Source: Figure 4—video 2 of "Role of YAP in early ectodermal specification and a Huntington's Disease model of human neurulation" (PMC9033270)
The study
The authors grow neuruloids, self-organizing models of human neurulation, from human embryonic stem cells on 500 µm circular micropatterns. Cells receive three days of neural induction (SB431542 + LDN193189), then BMP4 with SB431542. They ask what the Hippo pathway effector YAP does in ectodermal lineages, and whether it differs in cells with a Huntington's Disease (HD) mutation.

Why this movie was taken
It is a detail view of part of one living HD colony, for comparison with similar movies of wild-type colonies. The cells are an isogenic RUES2 line with 56 CAG repeats in HTT. Green is YAP tagged with GFP at its own gene; red is H2B-mCherry, which marks nuclei. It is a single two-colour panel; a companion movie shows the same region in green only. BMP4 was added on day 3, and the movie covers 18 to 24 h afterwards. No clock or scale bar is printed, and the frame interval is not stated.

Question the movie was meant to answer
In HD cells after BMP4, where in the colony and where within cells is YAP found, and does this change over time?

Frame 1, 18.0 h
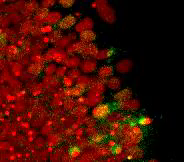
The rim of a Huntington's mutant neuruloid is choosing between ectodermal fates, 18 h after BMP4 joined a colony already induced toward neural ectoderm. In neuruloids generally, BMP4 acts most strongly at the edge, favouring non-neural fates there (epidermis, neural crest), while the centre stays neural. YAP could bias this choice: when Hippo kinases phosphorylate it, it is held in the cytoplasm or degraded; when crowding is relieved or tension rises, it enters the nucleus and drives TEAD target genes. Because GFP sits on endogenous YAP, its overlap with H2B-mCherry nuclei reports nuclear YAP, and the movie asks whether the mutation alters that pattern.

Already, YAP differs from cell to cell. Interior nuclei are tightly packed and mostly low in YAP, but scattered ones carry it, so it is not strictly confined to the border. Toward the looser margin, more nuclei contain YAP, one strongly, while patches of YAP between and beside nuclei probably lie in cytoplasm. Small, intense H2B bodies, many in the interior, are probably condensed chromatin from dying cells; the most intense compact YAP spots at the edge may be rounded or dying cells, so they are weak evidence of signalling. One frame cannot show whether YAP is entering or leaving nuclei.

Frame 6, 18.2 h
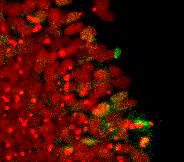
Cells at the rim are rearranging and turning over faster than the overall YAP pattern changes. One strongly YAP-positive nucleus just inside the margin can be followed: it stays clearly positive but its YAP is about a third weaker, while the cytoplasmic YAP patch beside it fades too. Import into the nucleus would have raised nuclear YAP, so movement of the patch or a change in focal plane is more likely. Two neighbouring rim nuclei also keep moderate YAP, so nuclear retention there outlasts the cells' jostling.

At the outer edge, intense YAP now surrounds elongated, condensed H2B. This is probably a dying, fragmenting cell, although a mitotic cell, whose YAP would spread once its nuclear envelope breaks down, is possible. Another compact YAP body lies against a rim nucleus and now contains almost no H2B, which suggests a bleb or cell fragment rather than nuclear signalling. Interior nuclei remain mostly low in YAP, with no inward spread.

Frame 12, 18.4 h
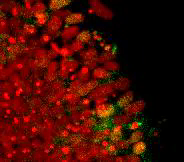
YAP is being redistributed locally among rim cells rather than entering nuclei across the tissue. The strongly YAP-positive nucleus just inside the margin still carries YAP, and a broad patch with little H2B now lies on its inner and lower side, probably cytoplasm of this cell or a neighbour. Its appearance without loss of YAP from that nucleus weakens the earlier import idea; cell movement or a change in focal plane explains it as well. Of the two adjacent rim nuclei, one keeps moderate YAP while the other looks weaker, so neighbours can differ.

The elongated condensed H2B at the edge has shrunk to a compact clump with smaller YAP remnants, with no sign of paired daughter chromatin, so death now looks likelier than mitosis. Small H2B bodies beside the shrinking YAP fragment higher up fit shedding of apoptotic debris. A rounder YAP-rich body at the lower edge could be a rounded or a dying cell. Interior nuclei stay mostly YAP-low.

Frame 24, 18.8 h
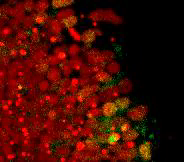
The rim cells keep their YAP-high or YAP-low identities while they shift and turn over. The strongly YAP-positive nucleus rounds up and draws close to its moderately YAP-positive neighbour; it holds its YAP, and the neighbour's nuclear YAP grows by about a third, so some rim nuclei may already be loading slowly. The YAP patch beneath them persists, but faint H2B now shows within it, so part of it is probably another nucleus entering the focal plane. At the upper edge, an elongated nucleus outside the packed tissue reorients and stretches outward yet stays YAP-low; open space alone is evidently not enough to load every nucleus with YAP.

Nearby, a dense H2B bar replaces a smooth oval nucleus. This could be a metaphase plate, though death is not excluded. The YAP-rich round body at the lower edge has become oval without breaking up, which favours a living cell. A new compact spot of intense YAP against condensed H2B probably marks a dying cell. The interior stays mostly YAP-low.

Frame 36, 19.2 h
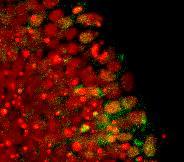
Rim nuclei take up more YAP while some rim cells divide and others die. Nuclear YAP in the outer cell rows rises by roughly 60%, more than in the spaces between nuclei or in the tissue as a whole, so this is partly nuclear enrichment; YAP-low nuclei still sit among the positive ones. The dense H2B bar at the upper edge resolved into two small, smooth nuclei separated across its long axis, so it was most likely a metaphase plate. Both probable daughters look YAP-low, as if division there did not trigger YAP loading. Two dense H2B bars now lie close together at the nearby margin, perhaps another anaphase. Farther down, paired dense H2B bodies have YAP at their outer ends: this may be a late division with YAP excluded from chromatin, though death remains possible.

The paired YAP-positive rim nuclei keep their YAP, while YAP outlines the low-H2B space beneath them, probably cytoplasm. I would revise the note on the elongated outer nucleus: its inner half now overlaps YAP, through either accumulation or an overlapping neighbour. The lower-edge oval stays intact with diffuse H2B, supporting a living cell with nuclear YAP. The interior remains mostly YAP-low.

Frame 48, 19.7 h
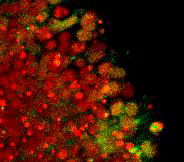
YAP keeps building in rim nuclei while a rim division finishes. Across the outer cell rows nuclear YAP rises by about half again and reaches roughly twice the level between nuclei. The two dense H2B bars at the upper margin moved apart, then gave way to smoother nuclei, supporting anaphase. The more interior daughter looks YAP-low and the outer one moderately positive, consistent with re-import, though crowding makes their identities uncertain. Farther down, the paired dense H2B bodies flanked by YAP also separate, but both remain small and condensed, and the YAP-positive oval around the outer one could be an overlapping neighbour. Division and death therefore stay open there.

The outer nucleus whose inner half overlapped YAP has rounded and now carries it throughout, favouring accumulation over an overlapping neighbour. Below the persistently positive rim pair, diffuse YAP broadens where H2B is weak, probably in cytoplasm. Just outside the margin, a compact body of condensed H2B around intense YAP has shifted quickly, so it is probably a detached dying cell. The interior remains mostly YAP-low.

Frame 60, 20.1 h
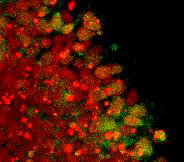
Nuclei at the mutant rim are being reshaped and repositioned, yet most keep their YAP state. In the lower rim cluster, one YAP-positive nucleus flattens into an ellipse and packs against its outer neighbour as that one shifts outward, and both retain YAP. The smooth nucleus just above them narrows to an oval but stays YAP-low, so stretching and a free edge do not by themselves load YAP. Fainter YAP outside H2B spreads beyond the cluster, probably in thin cytoplasm reaching onto open substrate.

The broad YAP patch inside this cluster contracts to a compact area with weak H2B rather than continuing to broaden; cell movement or a focal shift explains this as well as YAP loss. Near the upper edge, an elongated YAP-rich profile becomes two unequal nuclei without visible chromatin condensation, favouring separation of overlapping nuclei over division. Just above it, a compact, mottled, YAP-low nucleus gives way to dense H2B bars, which may be another division, although no matched daughters can be assigned. The detached dying cell drifts and dims somewhat but keeps its YAP core. The interior remains mostly YAP-low.

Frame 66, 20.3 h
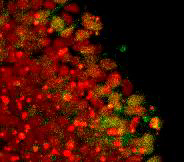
The lower rim of the mutant colony moves as a group along the margin while the upper rim barely shifts, so the tissue is probably deforming locally. The YAP-positive pair and the smooth YAP-low nucleus above it travel together and keep their opposite YAP states, so moving beside YAP-rich neighbours does not equalise them. The diffuse YAP fringe outside the pair gives way to a compact spot, perhaps because thin cytoplasm retracted, though a cell fragment would look similar.

The broad YAP patch inside this cluster widens again and overlaps more H2B at its outer end. Its earlier contraction therefore probably reflected movement or focus rather than YAP loss. Beside it, a dense, YAP-poor H2B bar appears near a previously dim nucleus. This could be a metaphase plate or dying chromatin; separation into two would favour division. The interior stays mostly YAP-low.

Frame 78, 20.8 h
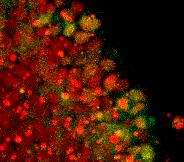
A dying cell drifts about the mutant rim while its living neighbours keep remodelling. The condensed body already loose outside the margin moves back against the lower rim, then drifts well away, and ends as several dense H2B lumps around weak YAP. That fits apoptotic fragmentation and lost adhesion, and its YAP says little about signalling.

The dense H2B bar in this cluster disappears without a clear matched pair of daughters. Only a small dense H2B body remains nearby, so division is not confirmed and death is still possible. One rim nucleus appears with compact, intense H2B and YAP in the space around it; this may be mitotic chromatin condensation releasing YAP, though movement makes its identity uncertain. Near the upper rim, a new H2B bar replaces a dim nucleus, probably a metaphase plate.

The outer upper nucleus rounds up and its YAP overlap grows and holds, suggesting modest accumulation. The smooth YAP-low nucleus slips inward, still mostly YAP-low. The broad inner YAP patch disperses around one YAP-positive nucleus. The interior remains mostly YAP-low.

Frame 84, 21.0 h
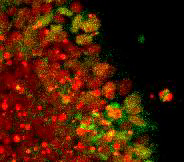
YAP strengthens within small clusters at the mutant rim and in the cell rows just behind them. In the lower rim cluster, the broad inner YAP patch gives way to several compact YAP-rich areas with little H2B, squeezed between nuclei. These are probably cytoplasm compressed by crowding or rounding cells, although blebs from dying neighbours would look similar. The condensed nucleus nearby stays compact and gains an intense YAP cap on one side. Mitotic rounding should spread YAP around the chromatin, so such a lopsided cap makes blebbing or an overlapping cell at least as likely.

The rim nuclei outside it keep moderate YAP as they pack together. The compact YAP spot beside them becomes a diffuse fringe, favouring living cytoplasm spreading outward over a fragment.

At the upper rim, the H2B bar is gone. A YAP-poor nucleus lies at its site, with a thin YAP-rich profile just outside it. These could be two daughters of a division, only one of them carrying YAP, but a neighbour moving in is as likely, so re-import is not shown here. The detached dying cell drifts with its fragment, so it is no longer anchored.

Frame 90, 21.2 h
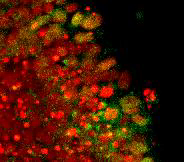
Two rim cells now look as if they are entering mitosis, a normal reason for YAP to leave chromatin that doesn't require Hippo signalling. The condensed nucleus in the lower cluster loses its lopsided YAP cap and sits rounder inside a fairly continuous YAP halo, as expected when a cell rounds up and YAP mixes into its cytoplasm. This makes my earlier preference for a bleb or overlapping cell less likely, although some YAP still overlaps the chromatin and no plate has formed.

Just above, where a moderately YAP-positive nucleus lay, H2B is compact and intense, YAP overlap is low and faint YAP surrounds it. This is probably the same cell condensing its chromatin, but a YAP-low neighbour moving in is possible.

The YAP-rich areas squeezed between nearby nuclei shrink, so they were transient. At the upper rim, crowded YAP-positive nuclei resolve into separate ovals and keep YAP. The smooth YAP-low nucleus stays low. The detached dying cell drifts back toward the colony, its YAP core nearly gone.

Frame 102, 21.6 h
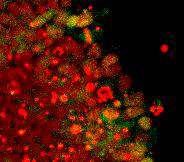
One of the two suspected mitoses now gains strong support. In the upper cell, compact H2B becomes granular and then opens into a ring with YAP weak on the chromatin and faint around it, as in a prometaphase chromosome rosette seen end-on. Its low chromatin YAP therefore probably reflects nuclear envelope breakdown rather than Hippo signalling; in mammary epithelial cells YAP is likewise excluded from condensed chromosomes (PMC7486942). The lower candidate instead narrows and broadens again without forming a plate, keeps YAP over its H2B, and its halo shrinks to one side, so I would withdraw mitotic entry there as the favoured reading.

At the upper rim, an elongated YAP-positive nucleus rounds up and is then replaced by a dense H2B bar with YAP alongside. Rounding before the bar fits entry into mitosis and a metaphase plate, though death or a replaced cell is possible.

The detached dying cell drifts over a YAP-positive rim nucleus and off again; the nucleus's brief H2B clumps were probably this overlap. Its outer neighbour rounds up, still YAP-positive. YAP dims slightly everywhere by the end, which looks like focus or intensity rather than biology. The smooth YAP-low nucleus and the interior stay mostly low.

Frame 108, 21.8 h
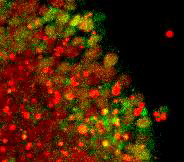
YAP signal jumps across the whole mutant tissue, by about 1.7 to 2-fold from the rim to the deep interior, while H2B barely changes. A rise this even and this sudden, following a slight dip, is probably partly focus or intensity; it is not selective nuclear entry, since nuclei and the spaces between them brighten alike. The interior still ends well below the rim.

The rim division moves forward: the prometaphase chromatin ring is gone, and a dense, elongated H2B mass with faint YAP around it lies just outside its former site. This is probably the metaphase plate turning edge-on. A second compact H2B body lies inward, so separating anaphase sets are possible, but a dense neighbour was already there. At the upper rim, the H2B bar gives way to two smooth nuclei either side of its site, favouring division over death. Both carry YAP, the outer more strongly, consistent with re-import as nuclei re-form.

The lower condensed cell, never convincing as mitotic, is replaced by several compact YAP-rich and H2B-rich bodies, probably apoptotic fragmentation. Beside the lower rim pair, lumpy dense H2B appears with a one-sided YAP cap, more like a dying cell than a mitosis.

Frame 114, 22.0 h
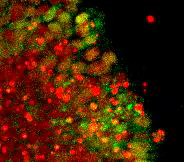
The suspected rim division now looks doubtful. Instead of two matched chromatin sets, several uneven, compact H2B bodies lie where the dense mass was, and small H2B fragments have appeared just outside the margin. This fits a dying cell breaking up, or debris drifting over the site, better than anaphase, so I would withdraw the metaphase reading at 21.8 h as favoured. The rearrangement was abrupt, so identities are uncertain.

Beside the lower rim pair, the dense H2B stays compact while its outer YAP cap disappears and a bright YAP spot lies on its inner side. A dying cell may have rotated or a separate fragment moved in; nuclear YAP entry would not look like this. The detached apoptotic cell loses its YAP fringe as it drifts.

Living rim cells are steadier: the upper YAP-positive nuclei and the rounded outer nucleus keep YAP as they repack. In the lower cluster, YAP remains patchy between nuclei, and the deeper interior stays mostly low.

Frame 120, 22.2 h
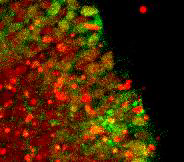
An upper rim cell has probably entered mitosis. Where a YAP-positive nucleus lay, H2B is now a dense, straight bar pointing toward the margin, with strong YAP along the colony edge outside it, as expected for a metaphase plate with YAP released into cytoplasm. The YAP arc also passes neighbouring nuclei, so it may include their cytoplasm, and death is not excluded until the bar separates. The rearrangement was abrupt, so tracking is uncertain.

Just below, rim nuclei close the gaps between them; the rounded outer nucleus narrows yet keeps YAP, so reshaping does not empty it. In the lower cluster, scattered YAP patches give way to a broader, H2B-poor area around one condensed body, probably cytoplasm gathered between cells rather than nuclear entry. YAP now lies on both sides of the dense H2B beside the lower rim pair, so mitosis is possible there, though fragmentation remains likelier. The detached fragment cluster has left its place, and the interior stays mostly low.

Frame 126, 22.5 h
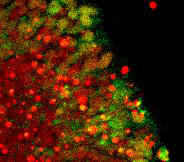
The probable upper rim mitosis appears to have finished, and YAP is back over chromatin. The dense H2B bar is gone, and smooth YAP-positive nuclei lie on either side of its site, spaced along the margin, as expected if chromosomes separated across the plate. Crowding prevents firm daughter assignment. The strong YAP arc outside it fades to a diffuse fringe, consistent with YAP re-entering re-formed nuclei and the rounded cell spreading again.

Beside the lower rim pair, dense H2B is now several uneven bodies with small YAP remnants, favouring apoptotic fragmentation over mitosis. A compact H2B body has also moved just off the margin, probably shed debris. Lower down, a round YAP-rich body with H2B at its periphery appears outside the colony, probably a dying or detaching cell.

In the lower cluster, the intense YAP patches soften into a rounder, H2B-poor area, probably cytoplasm relaxing after crowding. The outer upper nucleus elongates yet keeps YAP, and the interior stays mostly low.

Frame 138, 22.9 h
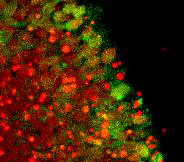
Condensed chromatin well inside the mutant rim briefly resembles an anaphase but is more likely dying. Two parallel H2B bars of similar width now lie a narrow gap apart; however, two compact bodies were already there one view earlier, and the gap has narrowed by about a third instead of widening as segregating chromosomes would. Division away from the margin is therefore not established.

Nearer the edge, a diffuse YAP-rich area with little H2B condenses into a rounded body with faint H2B throughout and an intense YAP spot on its inner side, as the space around it opens. The cell is probably contracting and rounding, which concentrates YAP over or around its nucleus; nuclear import, early mitosis or early death could look similar.

At the upper rim, YAP-positive nuclei draw inward and pack around a YAP-low centre, leaving a diffuse YAP fringe, probably thin cytoplasm, toward open substrate. The outer upper nucleus rounds again yet keeps YAP. Condensed, YAP-poor bodies gather along the margin, consistent with continued shedding. The deeper interior stays mostly YAP-low.

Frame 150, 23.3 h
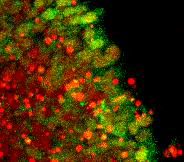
YAP builds further at the mutant rim, where the positive cells begin to join into a continuous outer band. Signal in the outer rows rises by about a quarter, and the tissue just behind and the interior also gain.

The condensed chromatin inside the rim does not behave as an anaphase: the paired bars first break into several uneven bodies, then regroup as two masses farther apart, one of them lobed. None smooths into a nucleus, so fragmentation of dying cells explains them better than chromosome segregation.

The rounded YAP-rich cell at the margin first contracts further as H2B fades within it. In the next view a narrow H2B bar that still overlaps YAP lies nearby, and the strong YAP halo is gone. A metaphase plate is possible, but YAP overlapping the bar and the lost halo fit a flattened or neighbouring nucleus equally well. Diffuse YAP fills the gaps beside it, probably from cytoplasm spreading.

At the lower edge, two apoptotic bodies detach, then gather into one fragment cluster with little YAP left. At the upper rim, the ring of YAP-positive nuclei opens and several flatten without losing YAP.

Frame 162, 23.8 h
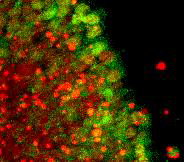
The mutant rim spreads into a dent in its edge, and YAP remains concentrated in this outer band. A diffuse YAP fringe, probably thin cytoplasm, first fills the dent, then a smooth, moderately YAP-positive nucleus appears behind it. At the upper rim, flattened nuclei round up and keep YAP, while the outer upper nucleus moves inward and looks YAP-poor beside a strongly positive neighbour.

The narrow H2B bar near the margin broadens, dims and disappears without dense daughters, so it was probably a flattened nucleus rather than a metaphase plate. Deeper in, the paired condensed masses draw closer, turn lumpy and stay condensed, as expected of dying chromatin. Nearby, two compact YAP-rich, H2B-poor areas intensify, probably crowded or rounding cytoplasm.

Condensed bodies leave the margin quickly, consistent with apoptotic shedding. YAP in the deeper interior holds steady, well below the rim; whether this rim pattern reflects the HD mutation requires the wild-type comparison.

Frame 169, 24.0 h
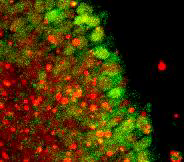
The mutant rim ends the movie still remodelling, with YAP strongest in a band of cells along the margin. The upper rim nuclei shift slightly and keep YAP. The formerly YAP-poor outer upper nucleus flattens beside its strongly positive neighbour, and YAP now overlaps its inner-facing lower part, through overlap or uptake.

Of the two compact YAP-rich areas nearby, one seems to move to the edge and shows H2B within it, so it is probably a cell with nuclear YAP rather than only crowded cytoplasm. The other disperses into a broad, diffuse YAP zone as cells pack behind the lower rim; identities are uncertain between views.

Deeper in, the condensed masses are now several uneven bodies, consistent with death. Nearby, paired condensed bodies carry YAP signal and resemble fragments more than daughters.

Across the whole clip YAP has risen roughly fourfold at the rim and by a similar factor behind it, while H2B changed little in the interior. YAP therefore increased across the field on top of cell-by-cell differences, without an inward-moving front; the interior stays at less than half the rim level. Any HD-specific difference still requires wild type.

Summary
BMP4 acts on a neurally induced colony, and the Hippo pathway influences how much YAP each cell keeps in its nucleus. At 18.0 h most nuclei of this HD colony are YAP-low, with a few positive cells, mainly near the margin. Between 18.8 and 19.7 h rim nuclei gain YAP faster than the spaces between them, from about 1.3 to 1.9 times the surrounding level. Afterwards nuclei and surroundings brighten together, with one field-wide jump at 21.8 h. By 24.0 h YAP forms a nearly continuous outer band, about four times brighter than at the start.

This corrects my notes: following single cells, I stressed stable states. The interior also rose, by a similar factor from a lower base, so the rim-to-interior contrast of roughly two-fold changed little. H2B stayed nearly constant there, so general laser or exposure drift is unlikely, but a focus or intensity change in the YAP channel alone cannot be excluded, especially at 21.8 h. Meanwhile, rim cells repack, some probably divide (19.2–19.7, 21.6–21.8 and 22.2–22.5 h), and condensed bodies are shed.

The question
Partly answered. In this HD colony YAP is highest at the margin, in nuclei and in cytoplasm between and outside them. It begins in scattered cells, becomes enriched in rim nuclei (18.8–19.7 h), then rises overall and evens out into a band (21.8–24.0 h). The early step suggests nuclear import or retention; the later one looks more like greater total YAP. Overlapping cells blur both.

The matched wild-type clip also shows a roughly fourfold rise at the edge and a weaker interior, so the rise itself is not HD-specific. Its YAP stays patchier between rim cells, whereas this HD band ends more even. That is one region of one colony each, with unknown display scaling. Timing is also uncertain: this clip holds 29 distinct images, about 13 min apart if it spans 6 h, but they are the last 29 of 48 in the quadrant movie captioned as the first 24 h, which would make them about 30 min apart and this clip about 14 h long.

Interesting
1. Nuclear YAP rises while the rim stays crowded. Crowding usually lowers nuclear YAP, so edge tension or BMP4-driven YAP expression may override it. Moderate confidence in the pattern, low in the cause. Test: measure nuclear-to-cytoplasmic YAP against local density in 3D, then inhibit myosin or BMP signalling.

2. YAP leaves condensed chromatin and overlaps nuclei again after probable divisions. In mammary epithelial cells this mitotic exit and re-entry precedes target-gene transcription (PMC7486942), so divisions might restart YAP output. Moderate confidence in the exclusion, low in the consequence. Test: faster 3D imaging with lineage tracking and a YAP target reporter.

3. HD rim YAP ends more uniform than wild type. In pluripotent HD colonies the edge restriction of activin signalling is lost (PMC10505792), so mutant cells might sense BMP4 more evenly. Low confidence. Test: phospho-SMAD1 and YAP in the same colonies, many per genotype.

4. Condensed H2B bodies are frequent in the interior and shed at the rim. Death could relieve crowding, relate to HD or reflect culture. Fairly confident that many are dying, unsure why. Test: a live caspase reporter in both genotypes.

